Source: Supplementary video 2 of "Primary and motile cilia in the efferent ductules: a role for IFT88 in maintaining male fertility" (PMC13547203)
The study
The authors delete Ift88, a gene for a transport protein used to build cilia, in the epithelium of the mouse efferent ductules (Villin-Cre), the small tubules carrying sperm from testis to epididymis. The epithelium has multiciliated cells, with many motile cilia, and reabsorptive cells with a single primary cilium.

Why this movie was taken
It is the knockout half of a pair with a control recording. Efferent ductules from an adult Ift88 conditional knockout mouse were freshly dissected, mounted in buffered saline at 35 °C and filmed on an inverted microscope with a 63x oil objective. Single greyscale panel, no fluorescent marker. Captured at 100 frames per second and slowed to 15 for playback; if no frames were dropped, frames are 10 ms apart, about 1.45 s in all. No scale bar or clock.

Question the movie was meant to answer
Is there ciliary movement at the epithelial surface of this ductule, and if so, what is it like?

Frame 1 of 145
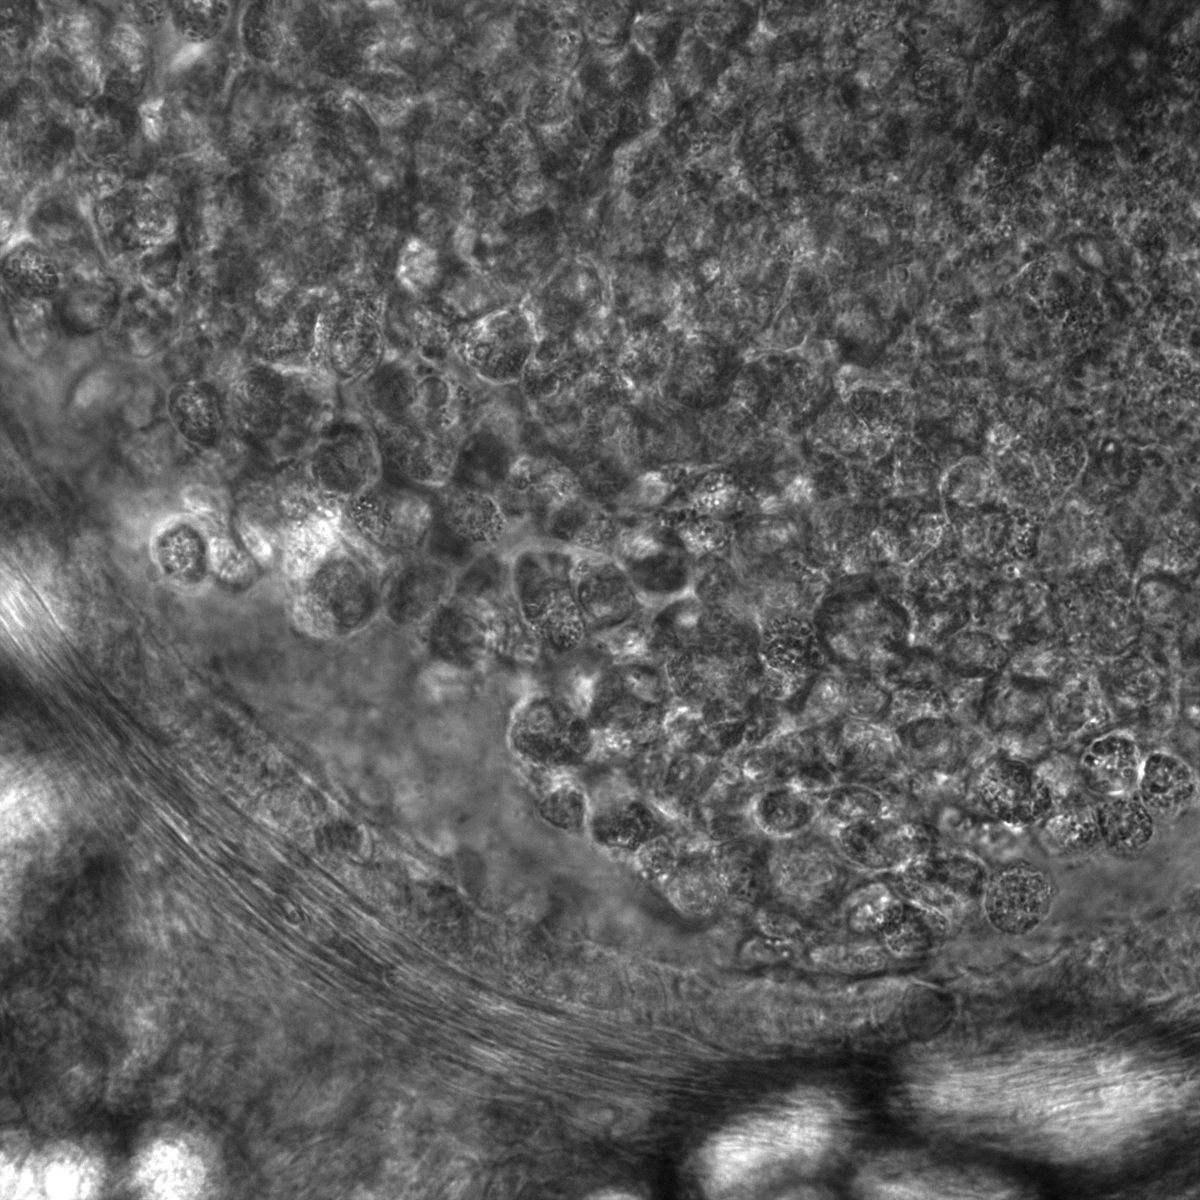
This is an efferent ductule, which carries sperm and testicular fluid toward the epididymis. Its wall is a curved sheath of parallel fibres, probably smooth muscle and connective tissue, lined by a thin epithelium whose apical edge faces a cleft of clear luminal fluid. In normal ductules, reabsorptive cells remove most of the fluid, while multiciliated cells beat to stir the contents and keep sperm from clumping; muscle contraction is thought to help drive transport. IFT88 belongs to the intraflagellar transport machinery that delivers building material to growing cilia, so its loss should leave epithelial cells with few, short or no cilia. The recording asks whether any cilia still beat here.

The lumen appears crowded: rounded, granular cells pack much of it, and no sperm tails stand out. These cells could be shed germ cells, immune cells or detached epithelium; their shape alone cannot decide, and dissection may have displaced some. Such crowding would fit impaired clearance but does not prove it. I see no clear ciliary fringe along the apical edge, though a small striped body within the epithelial band might be a ciliary tuft. One still frame cannot show beating, and the knockout assignment is itself inferred.

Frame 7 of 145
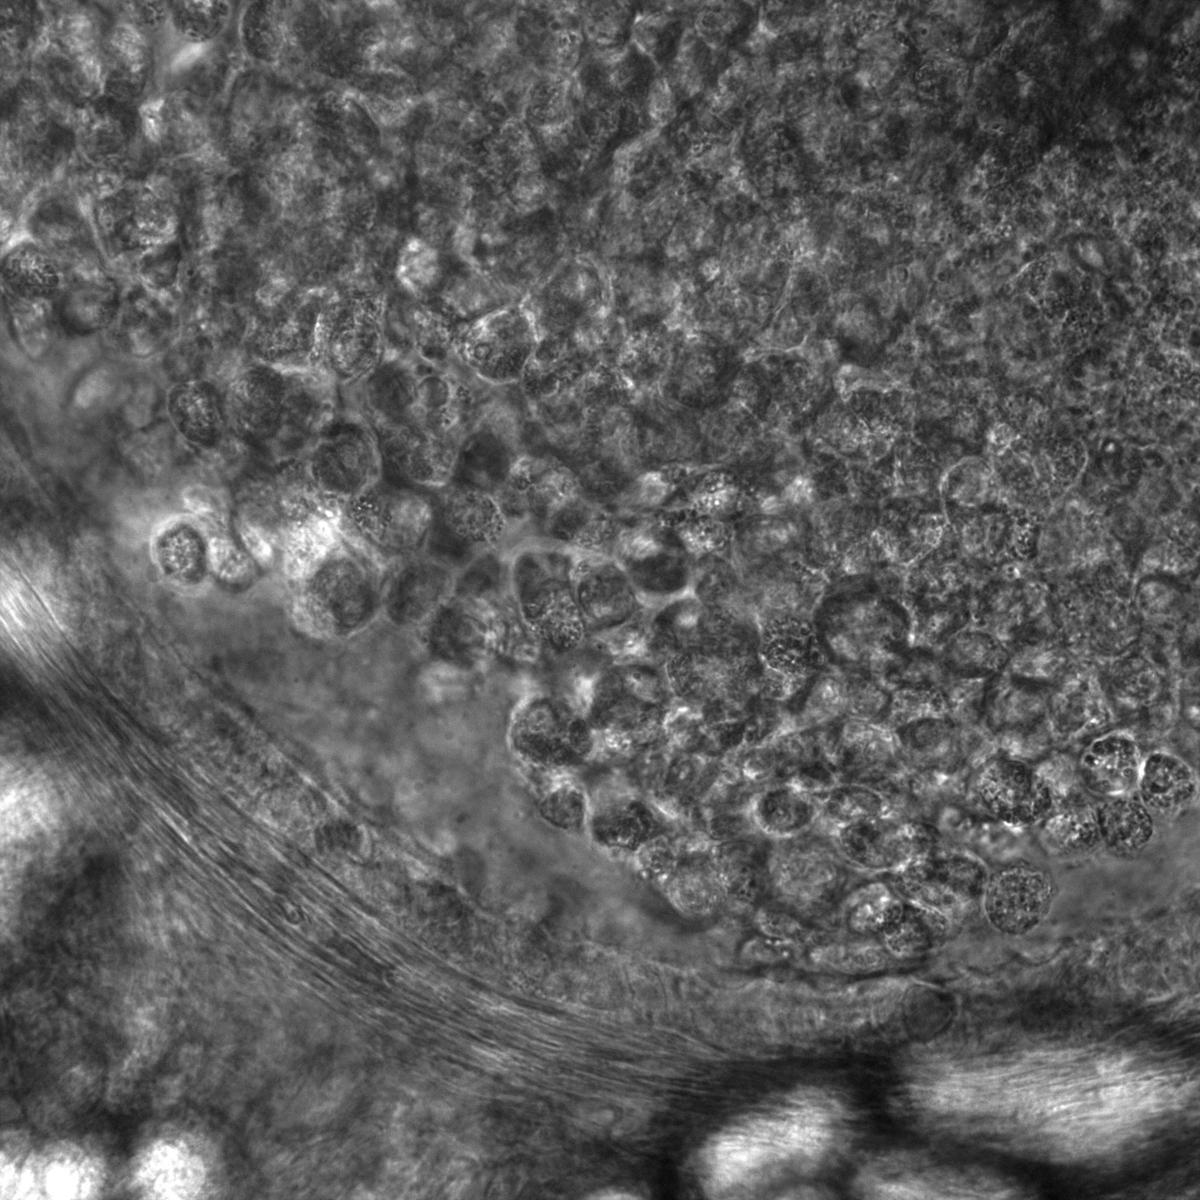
The epithelium shows no ciliary beating in these 60 ms. Its apical edge and the small striped body I flagged as a possible tuft keep the same form, and differ between frames no more than the neighbouring cells do. In the control recording of this study, tufts along the epithelium beat about 5 to 18 times a second, so this interval would hold about a third of a stroke to one full beat. An active tuft in focus should therefore have changed shape. Its stillness makes beating there less likely, though a slow or paused beat, or cilia out of this focal plane, would also look still.

The cleft fluid is the one part that moves: its small particles and blurred mottling shift slightly, in no common direction, as thermal jostling would move them. So the fluid is free but nothing drives it. The packed luminal cells hold their places and neighbours, which fits absent or immotile cilia after IFT88 loss, although crowded cells could resist a weak current. The unmoved wall says little about muscle, which contracts over seconds.

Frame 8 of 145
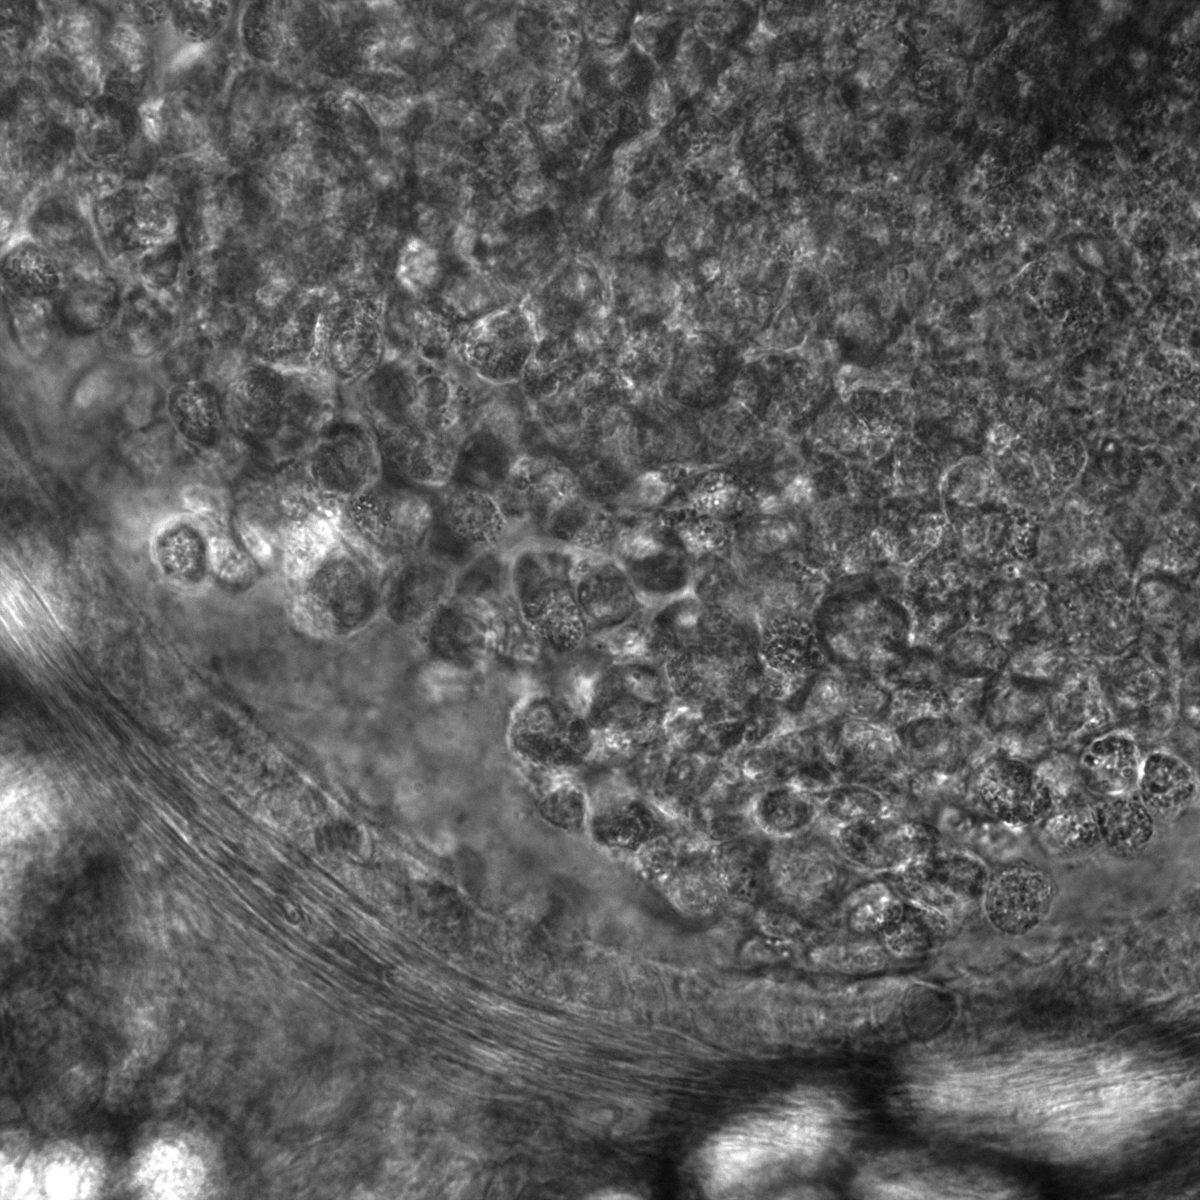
The epithelium again shows no ciliary stroke, and this step adds little to the earlier stillness. Ten milliseconds is about a twentieth to a fifth of a beat at the control rates of 5 to 18 per second, though a fast power stroke could still displace cilia visibly in that time. Along the apical edge nothing bends or sweeps, and the striped body keeps its bands and its place in the epithelial layer. It may be an immotile tuft or an ordinary structure inside a cell.

The luminal cells beside the cleft keep their outlines and contacts. The mottling in the fluid changes slightly more than the solid tissue does, which fits particles jostling at random, and I can follow no current there. This remains compatible with missing or immotile cilia after IFT88 loss, but so short a step cannot exclude a slow beat or a tuft between strokes.

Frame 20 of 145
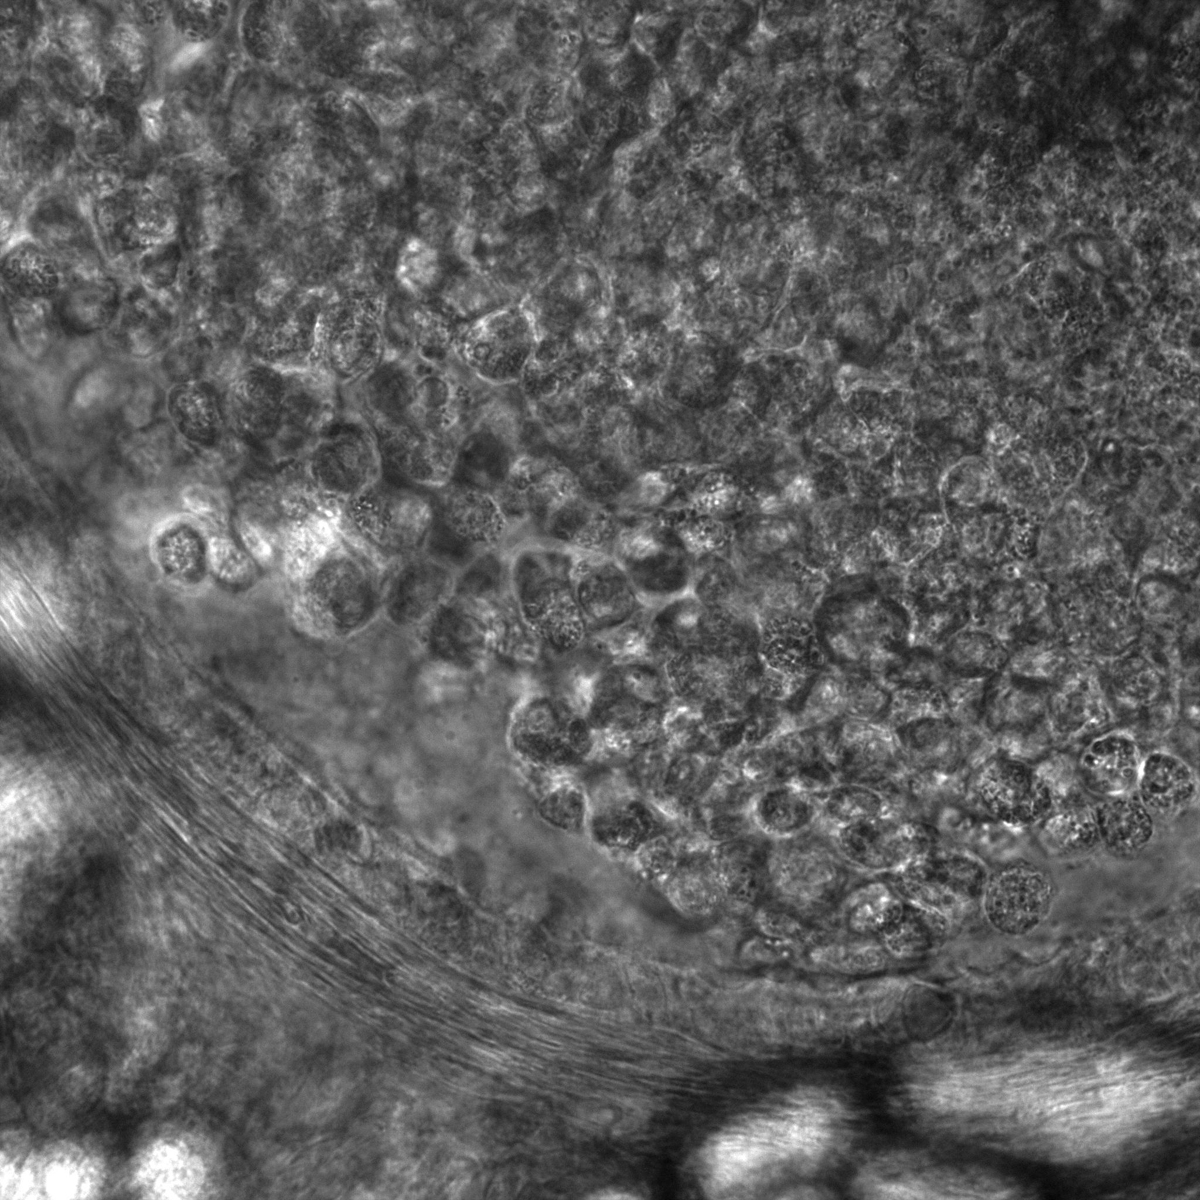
The epithelium still shows no sweeping ciliary fringe over this 120 ms, long enough for about half a beat to two beats at control rates. The striped body within the epithelial layer is as still as the tissue around it: its dark bands keep their spacing and place, and the slight shift it makes is shared by its pale rim, the neighbouring cells and the whole field. That shared shift belongs to the preparation, not to cilia. If the bands are a ciliary tuft, it is not beating in this interval.

The particles in the cleft do move. One of them, a small ringed speck, comes into sharper focus and shifts by roughly a fifth of its own width, while others go different ways. This is how loose particles wander in liquid without a current. Beating cilia would instead have swept the particles next to them to and fro at the beat rate. The luminal cells beside the cleft hold their places.

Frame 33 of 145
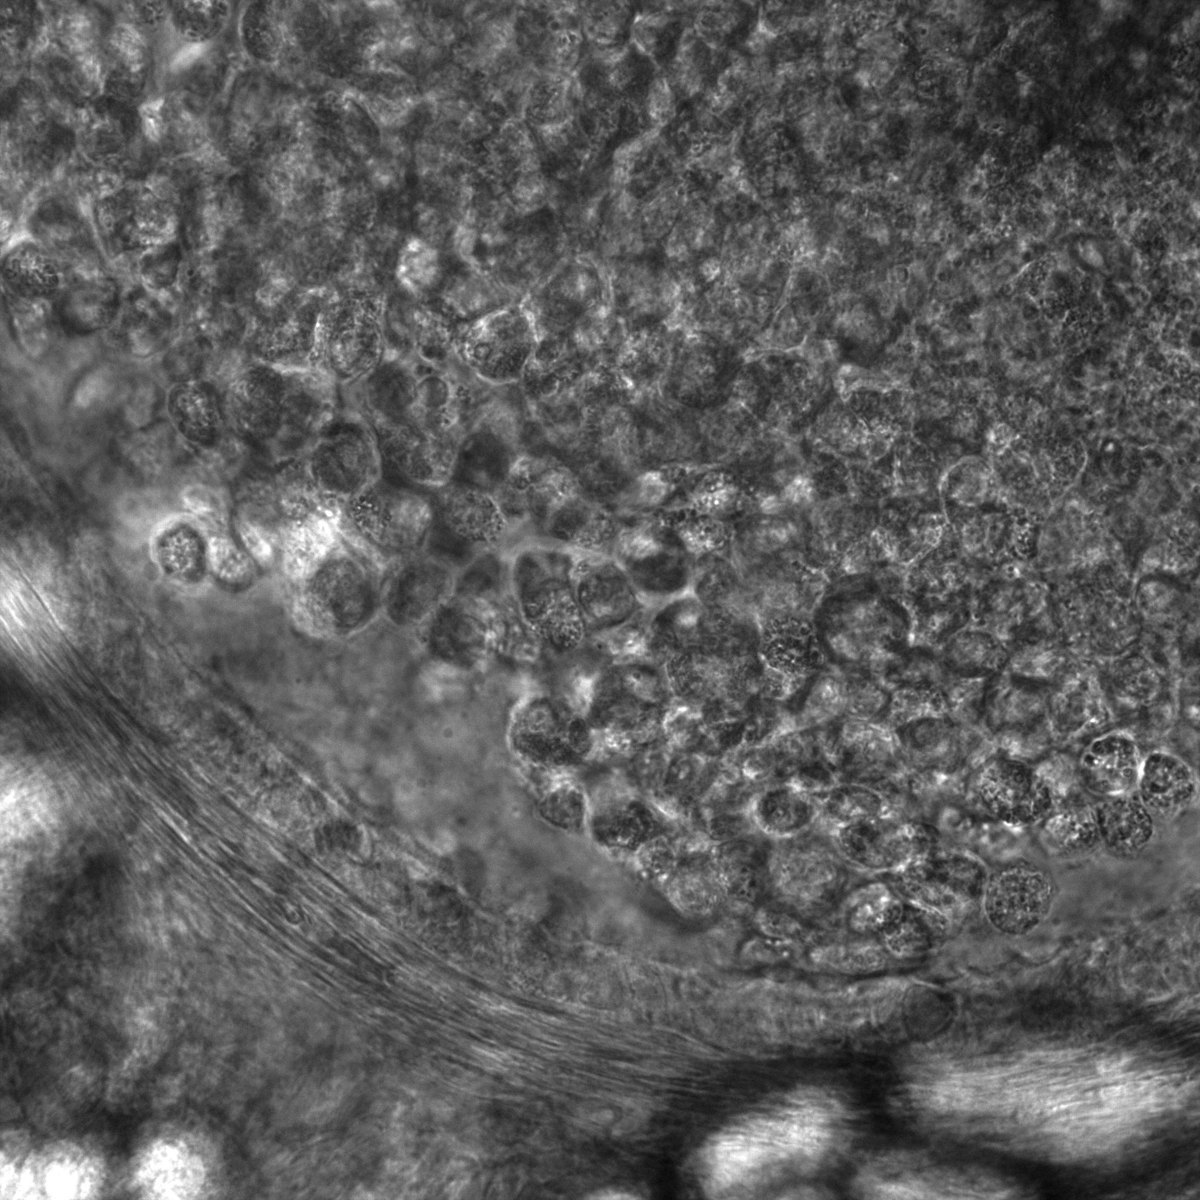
The epithelium is quiet over these 130 ms, which would hold about one half to more than two beats at control rates. The striped body keeps its bands in place, and changes no more than the neighbouring cells. Its position also argues against a working tuft: it lies inside the epithelial layer beneath the apical edge, whereas the beating tufts in the control recording stand out from the apical surface into the lumen. It could be an immotile or misplaced bundle of cilia, or an ordinary banded inclusion in a cell. Stillness alone cannot say which.

The specks in the cleft fluid keep wandering. The ringed speck moves about a third of its own width, and the particles as a group gain no clear direction. The fluid next to the epithelium is therefore loose enough to carry small particles, yet no ciliary stroke is stirring it. The luminal cells keep their contacts, so nothing transports them either.

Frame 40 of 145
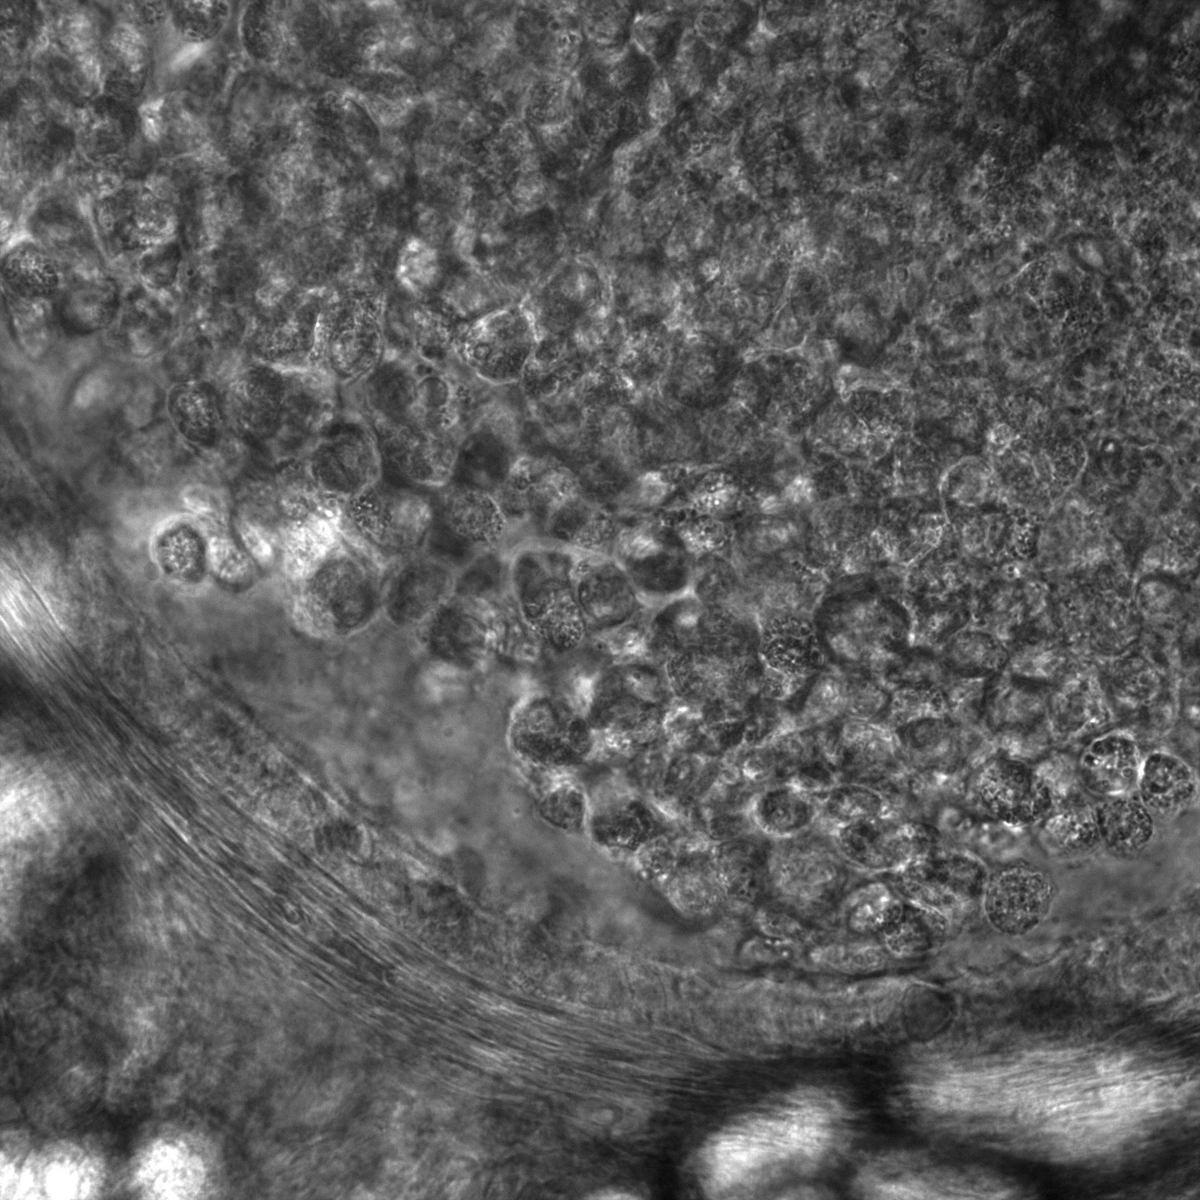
The epithelium did not visibly change state over these 70 ms, about a third of a beat to one beat at control rates. No fringe sweeps along its apical edge, and the striped body, its pale curved rim and the neighbouring cell borders all stay fixed together. Cilia beating in this body should have altered the bands while leaving the rim alone, and that does not happen.

The fixed rim suggests that the body lies in a pocket within or between cells. That is a guess, and it leaves open whether the bands are cilia at all. The luminal cells stay put. Small particles in the cleft go on jittering by a fraction of their width, so the fluid is free to move but is not being carried anywhere.

